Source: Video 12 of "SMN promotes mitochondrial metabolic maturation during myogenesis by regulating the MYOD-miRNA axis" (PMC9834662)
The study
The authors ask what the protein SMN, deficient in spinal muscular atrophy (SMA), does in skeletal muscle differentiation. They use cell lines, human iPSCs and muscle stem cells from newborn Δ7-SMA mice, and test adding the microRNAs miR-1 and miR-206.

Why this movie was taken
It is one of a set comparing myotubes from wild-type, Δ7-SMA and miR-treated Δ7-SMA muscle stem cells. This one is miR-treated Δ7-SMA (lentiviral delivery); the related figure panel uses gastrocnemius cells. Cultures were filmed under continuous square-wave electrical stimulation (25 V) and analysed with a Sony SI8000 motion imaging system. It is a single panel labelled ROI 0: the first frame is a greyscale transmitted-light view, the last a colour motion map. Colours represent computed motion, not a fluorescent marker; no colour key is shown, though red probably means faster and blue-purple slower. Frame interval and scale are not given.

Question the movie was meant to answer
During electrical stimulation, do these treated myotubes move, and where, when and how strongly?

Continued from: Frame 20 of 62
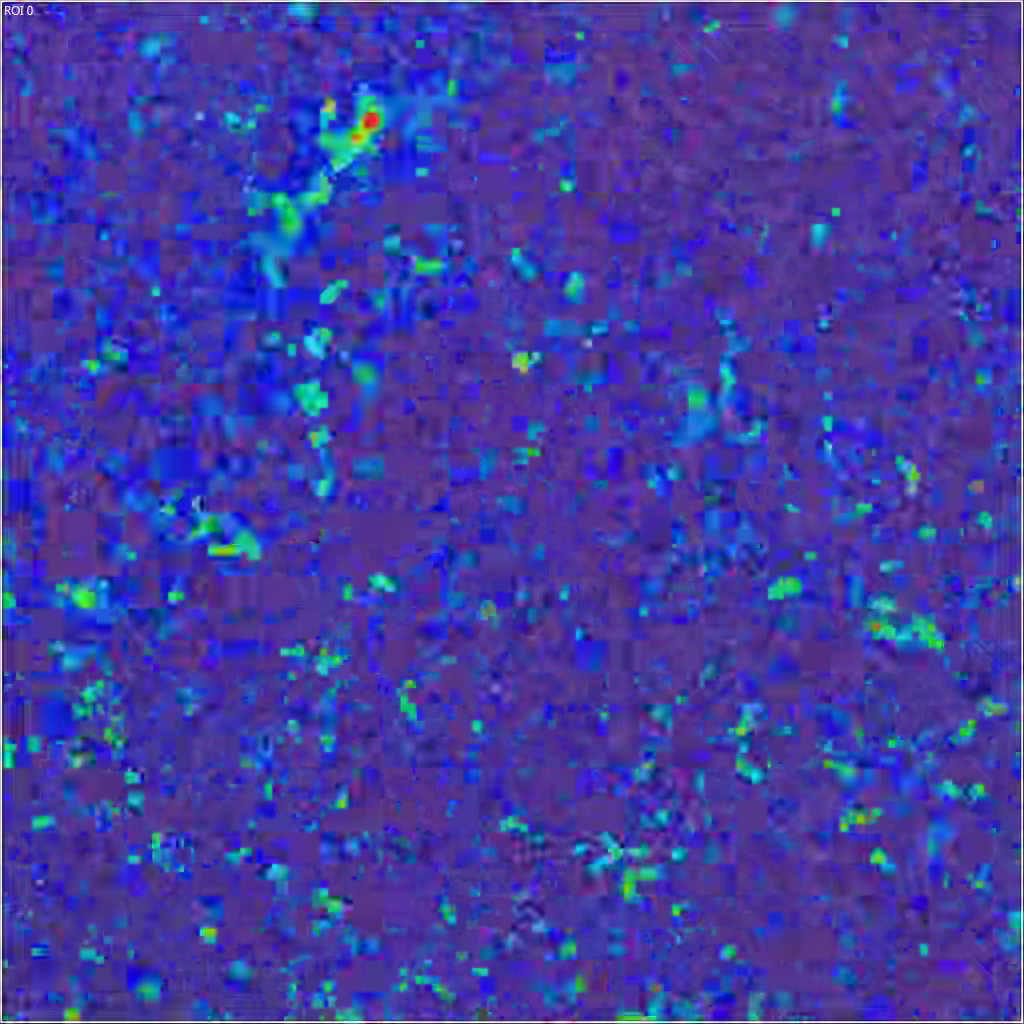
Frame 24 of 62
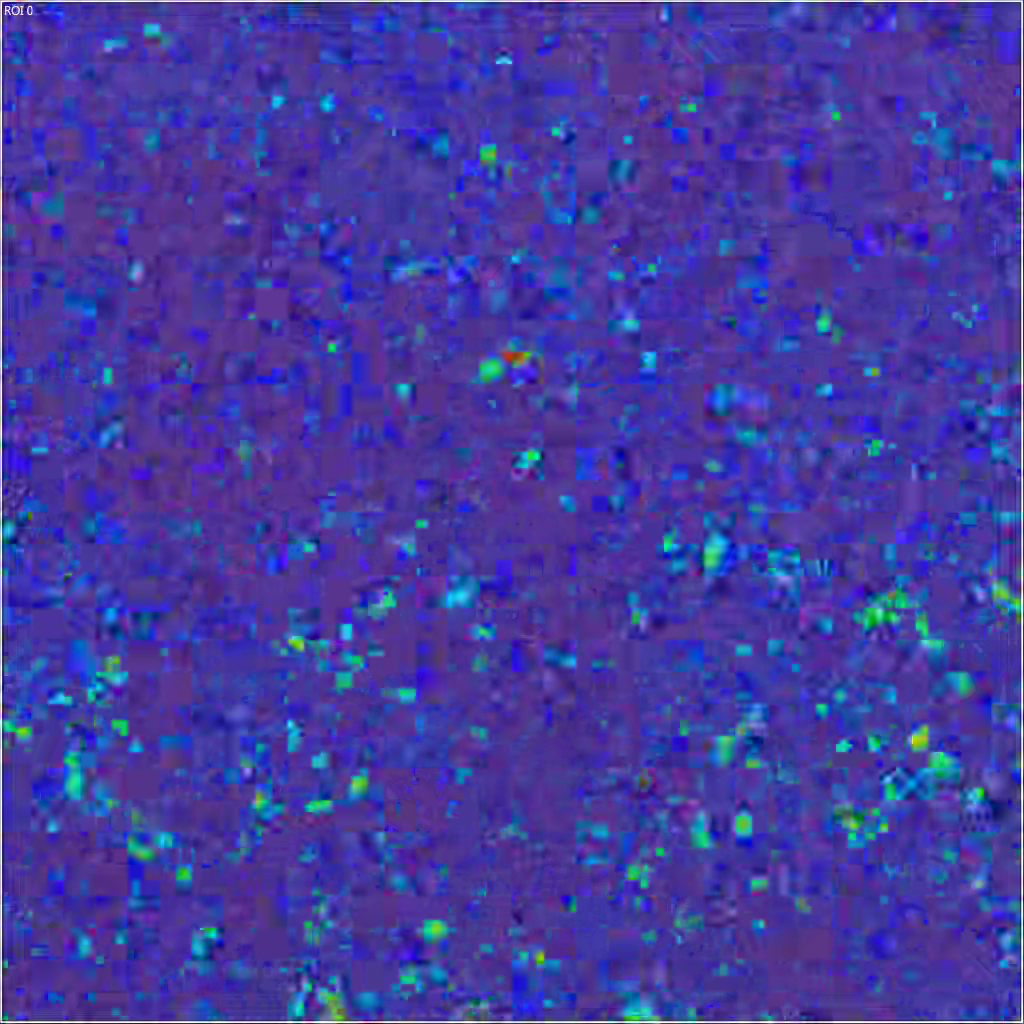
The culture is settling into a second near-rest, probably because the active myotubes have relaxed. The thick cable's upper half slows sharply within one frame step, leaves only faint traces in the next, and then falls to background. The surrounding slow motion fades with it, as expected if neighbouring cells were being carried through adhesions. The patches between the cable and the straight bundle line up again for one more frame before vanishing, which slightly strengthens the idea of cells linked to both.

The lower-left group is reduced to scattered spots. Calcium return to the sarcoplasmic reticulum and cross-bridge detachment would explain this rest, and in the paired transmitted-light recording the cable is back close to its starting place, so a held contraction is unlikely.

Broken streaks near the right edge recur without building into a coordinated band, leaving weak local twitching or mistracking possible. A small central spot returns and becomes fast in the latest frame; it lies above and apart from the straight bundle's lower end and does not spread along a myotube, so it is probably a loose body or mistracking. Whether the same cells restart together will test the shared trigger.

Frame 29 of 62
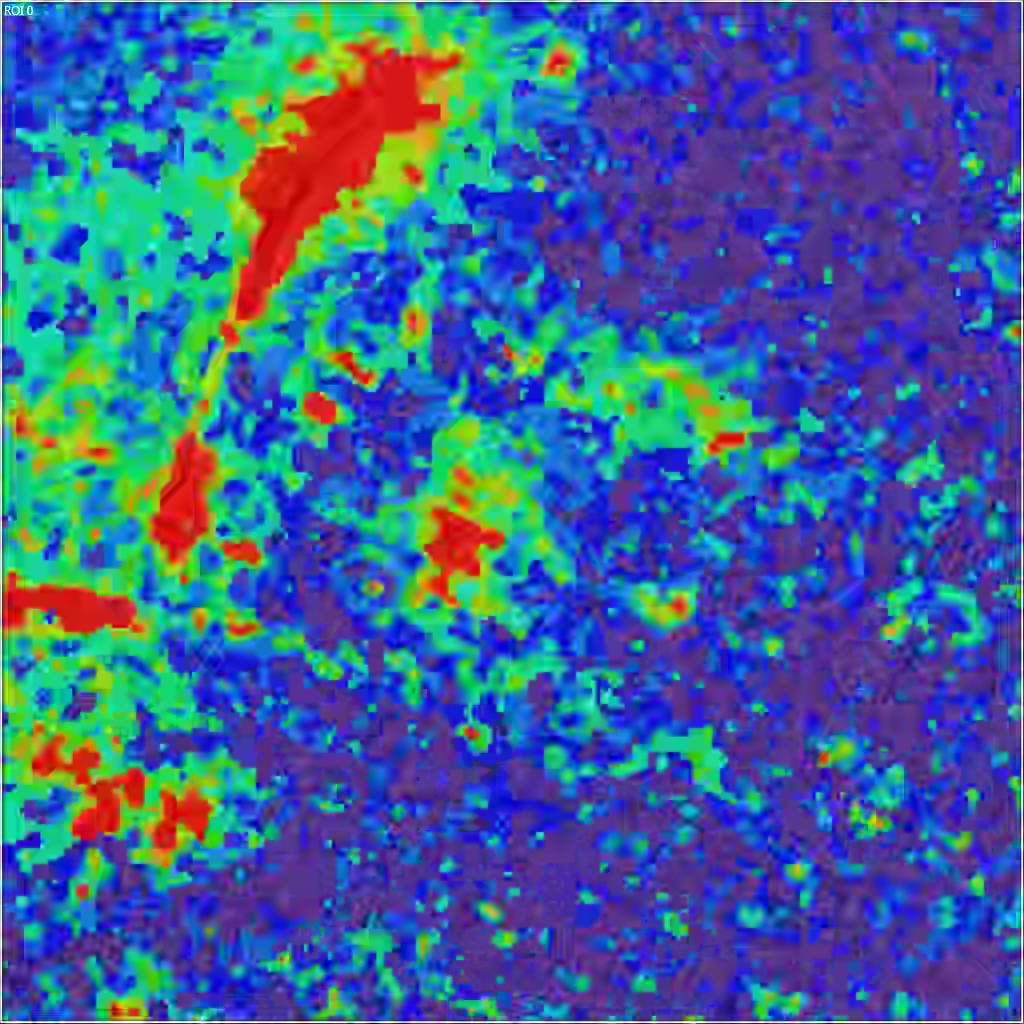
Several myotubes are probably contracting together again, as a shared trigger predicts. After four near-still frames, the thick cable's upper half moves fast within one frame step. A weaker strand joins it to a second fast stretch lower down, while the horizontal band at the left edge, the lower-left group, the lower end of the straight bundle and a weaker diagonal band right of centre start in the same step. This pattern repeats the burst 17 frames earlier, so the same cells can probably be re-excited, with calcium stores and cross-bridges ready again. One such interval cannot establish pacing.

The motion looks much faster than in the first burst, but this need not mean a stronger contraction. The earlier shortening was spread over two frame steps and this one falls almost wholly in one, and in the paired transmitted-light recording the cable's upper end travels about as far in both twitches.

Slower motion across the upper left fits cells strained through adhesions. The upper right and lower-right diagonal stay mostly quiet, again arguing against a whole-dish jolt.

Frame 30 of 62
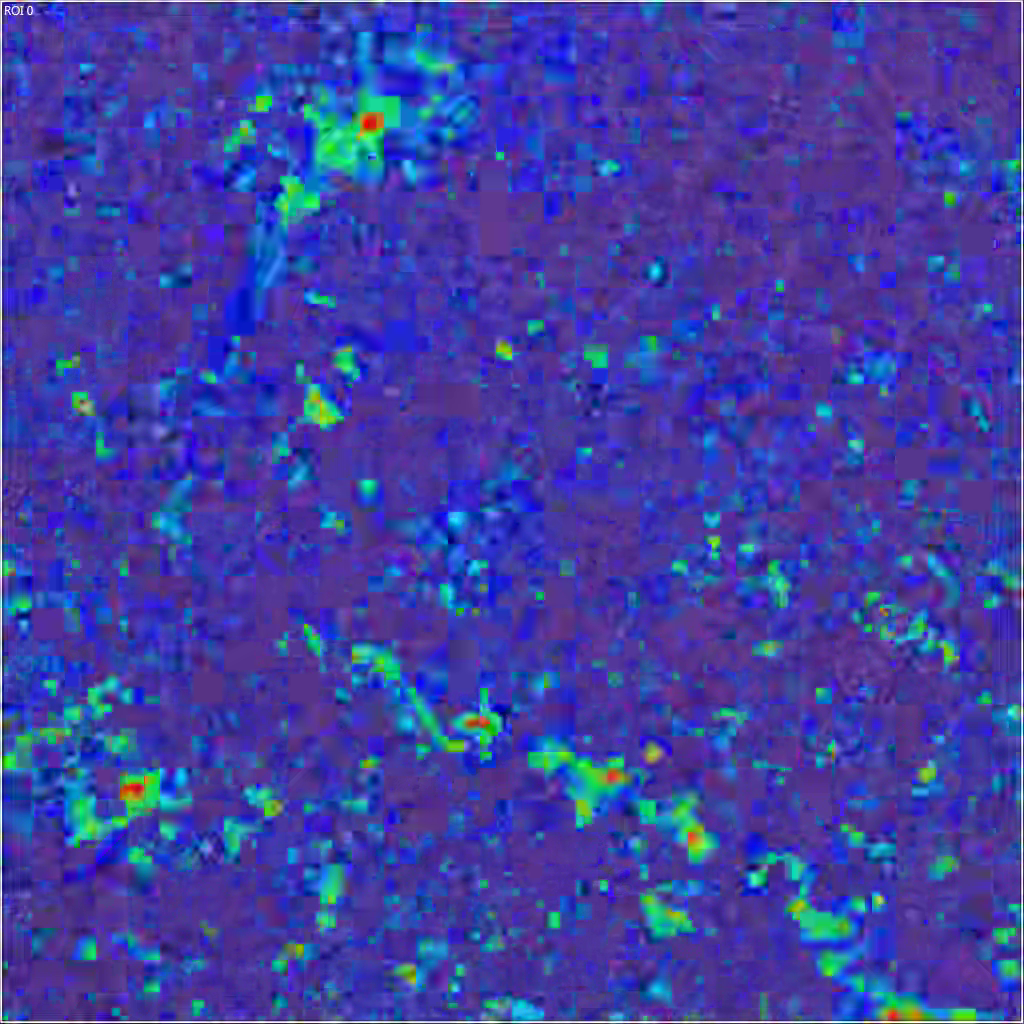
The thick cable and most of its partners have probably finished the fast phase of this contraction, while the long lower-right myotube or bundle starts to move. Within one frame step the cable drops to a small fast spot and weak traces, the horizontal band at the left edge disappears, and the central patch and lower-left group shrink to remnants. The upper-left cells quiet too, as passive drag predicts. The cable may be pausing at peak shortening; a later surge along it would support the return movement I suggested.

Broken fast patches now mark an oblique line from near the centre to the bottom edge, so the cable-then-diagonal order repeats. That weakens independent spontaneous firing and favours a shared trigger with different delays, perhaps from membrane excitability or calcium release. The lag is shorter than before, but coarse sampling could explain that. The patchiness suggests uneven or just-beginning shortening.

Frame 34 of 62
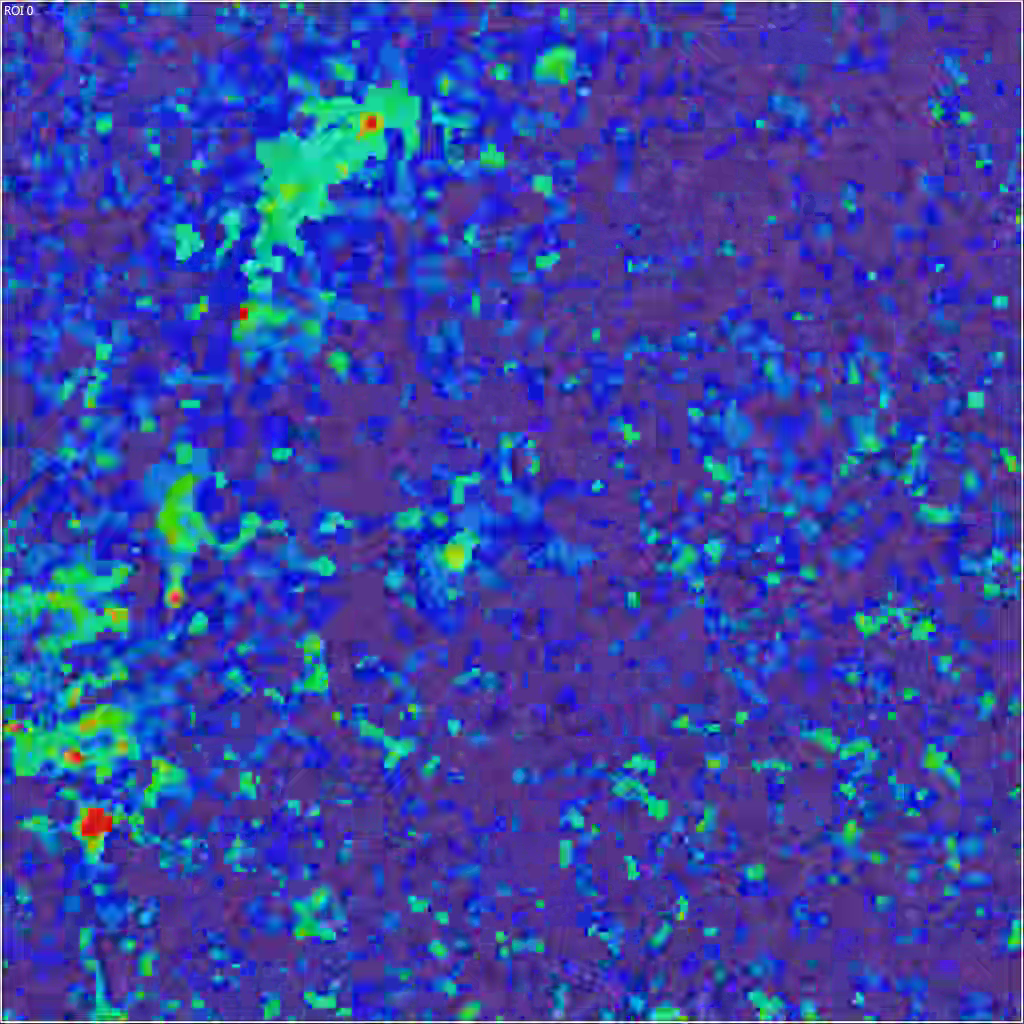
The thick cable is probably lengthening again after its contraction, with the lower-left muscle group moving first. The cable and the lower-right diagonal fall nearly still within one frame step while the lower-left cells keep moving. Those cells then surge, with motion reaching up along the left side and into the cable's lower stretch, and one step later break into patches as the cable's upper half surges.

This closely repeats the previous cycle's order and spacing, and the surge shares its fastest spot with the cable's earlier movement. The paired transmitted-light recording shows the cable held at full displacement through the still frames and then starting back, so this is a return rather than a second twitch. Calcium reuptake and cross-bridge detachment would let stretched matrix and neighbours pull it back, and release of lower-left tension might help.

The diagonal shows only fragments here, probably because its return is small and spread over several frames. Recurrence of the whole sequence strengthens the case for pacing.

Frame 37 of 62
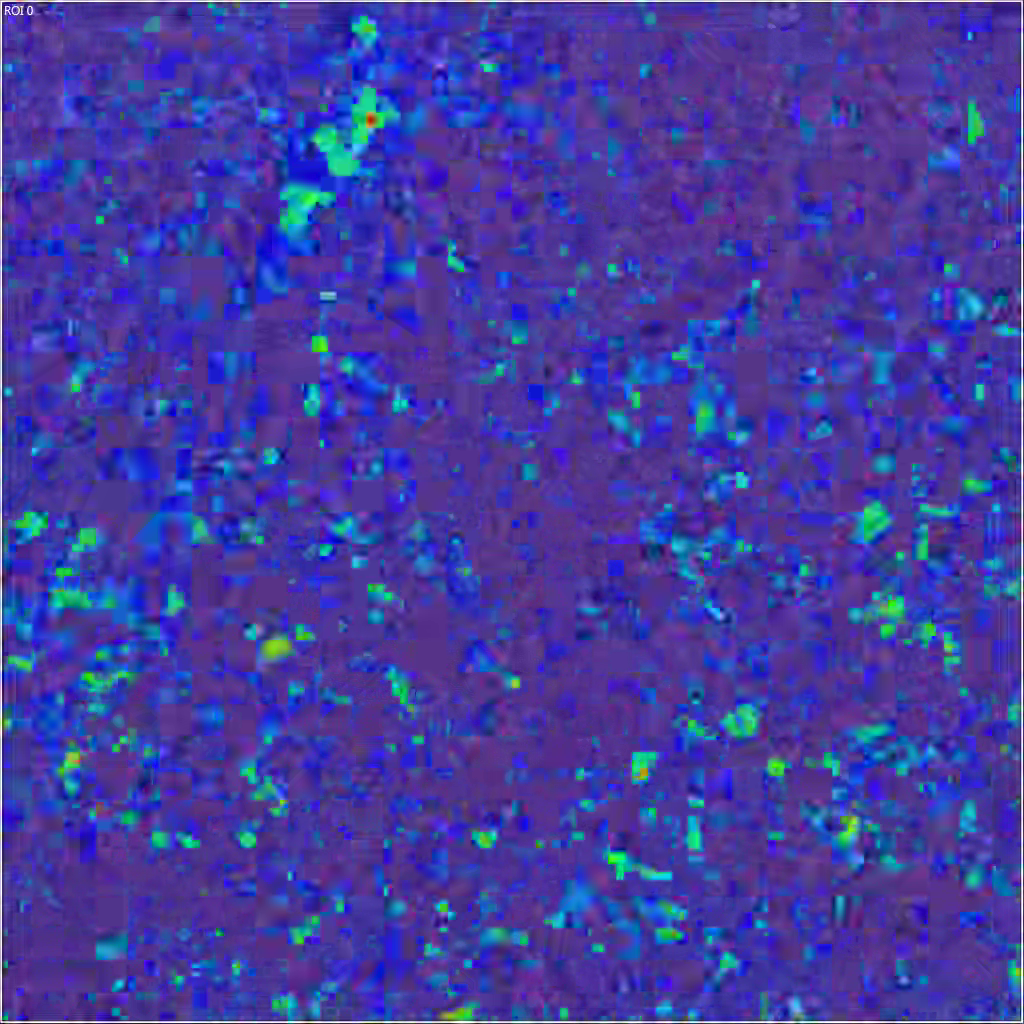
The thick cable is probably finishing a slow return to length, after the lower-left muscle group has largely settled. The lower-left motion shrinks to scattered fragments over two frames. The cable's upper half narrows and breaks into patches more slowly, keeping a fast spot near its upper end. Its slow surroundings fade too, as expected if neighbouring cells were being carried less.

This tail outlasts the cable's preceding fast phase, which collapsed within one frame step: the outward movement took one to two frames, the return about five. That asymmetry fits relaxation limited by calcium reuptake, cross-bridge detachment and viscous recoil of the matrix, and the paired transmitted-light recording confirms that the cable is moving back. A brief fast streak and then a chain of patches between the cable and the straight bundle may be cells linked to both recoiling, though mistracking is possible.

The opening fade looked much like this and came about two cycles earlier, as expected if it was the tail of an unseen twitch. The lower-right diagonal shows no coordinated movement.

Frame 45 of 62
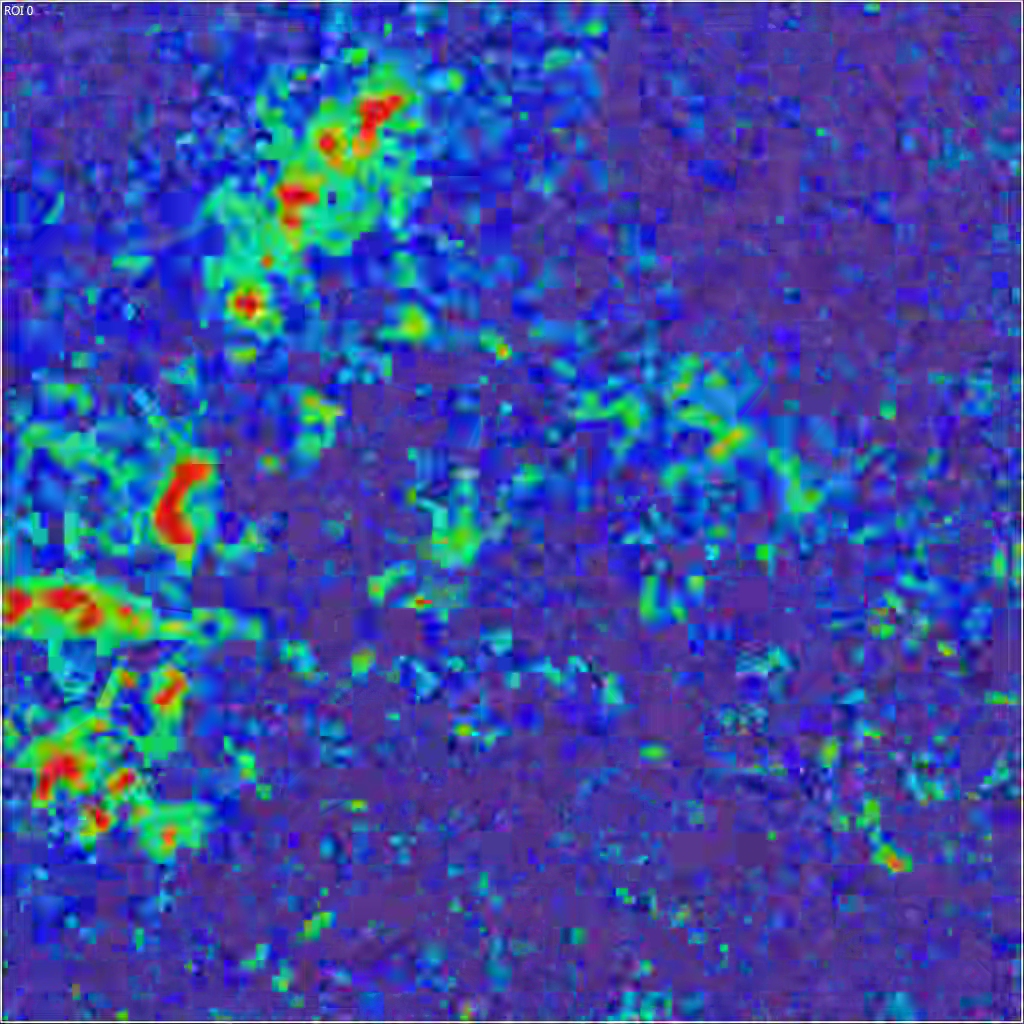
The same myotubes have probably contracted for a third time, after a full rest. The thick cable's last slow movement fades, the culture stays near background for several frames, and then, within one frame step, the cable's upper half and a stretch lower down move fast, together with the horizontal band at the left edge, the lower-left group and, more weakly, the straight bundle's lower end and the diagonal right of centre. This burst comes 16 frames after the second, which came 17 after the first, so the near-even spacing strengthens the case for pacing. A regular spontaneous rhythm remains possible without a stimulus marker.

The long quiet precedes the sudden start, while only a short pause precedes the slower return. That fits relaxed myotubes shortening quickly, pausing near peak, then lengthening. Repeated recruitment suggests calcium stores refill between twitches.

The lower-right diagonal shows only an isolated spot, consistent with its later start in both earlier cycles. The quiet upper right still argues against a whole-dish jolt.

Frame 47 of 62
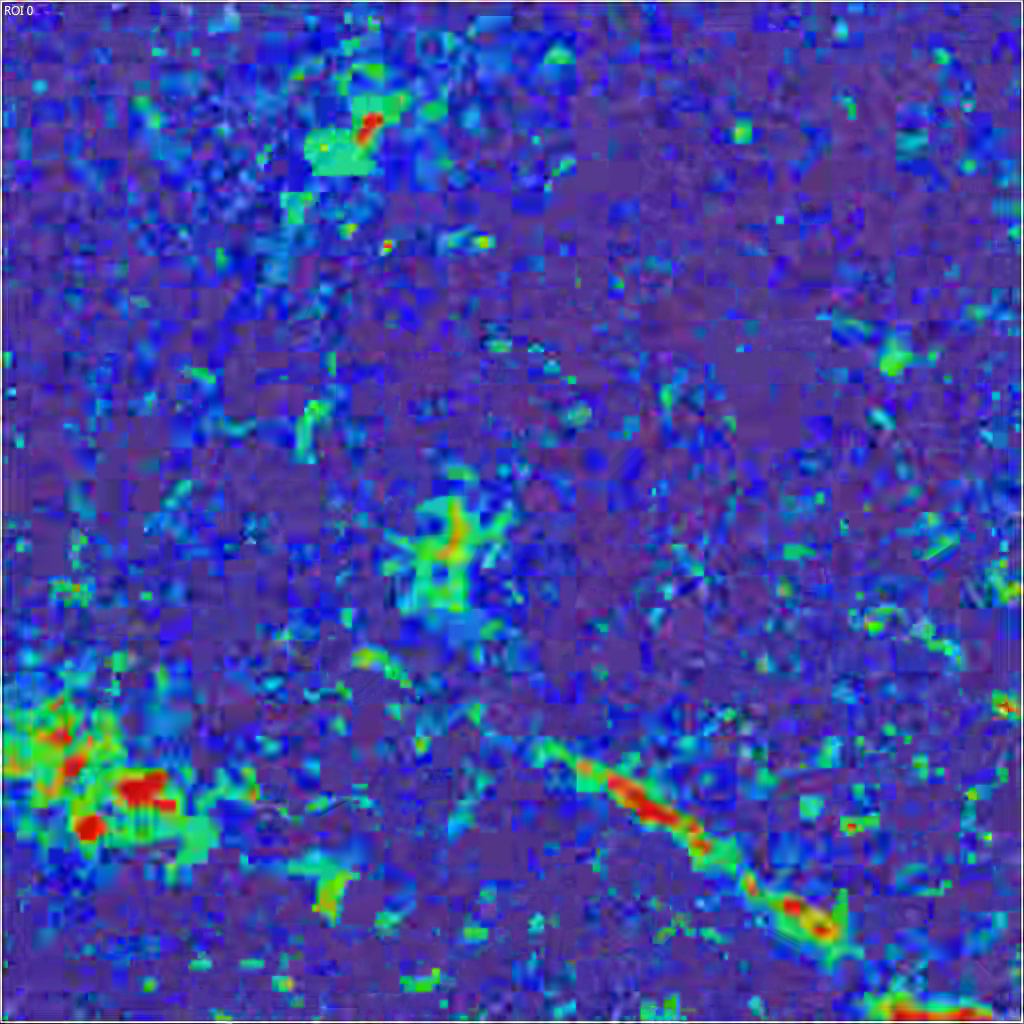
The lower-right myotube or bundle is probably contracting for a third time, just after the thick cable. The cable stays fast for one more frame while its lower stretch and the left-edge band weaken. One step later the cable is down to a small fast spot, and the diagonal moves suddenly along much of its length, together with the band at the bottom edge. Its lag has been two, one and now two frames, so it probably keeps the cable's rhythm with a short, steady delay that coarse sampling blurs. Slower excitation or calcium release could cause that delay; quiet cells between them still make tugging unlikely.

The lower-left group dips and then quickens again, as in the first cycle. Its displacement in the paired transmitted-light recording is still growing, so some of its crossing myotubes are probably shortening late.

The central patch, the lower end of the straight bundle, strengthens as the cable quiets, just as it did in the first cycle. It is moving up toward the bundle's middle while the cable's upper end moves down, so drag from the cable cannot easily explain it; the bundle itself is probably shortening.

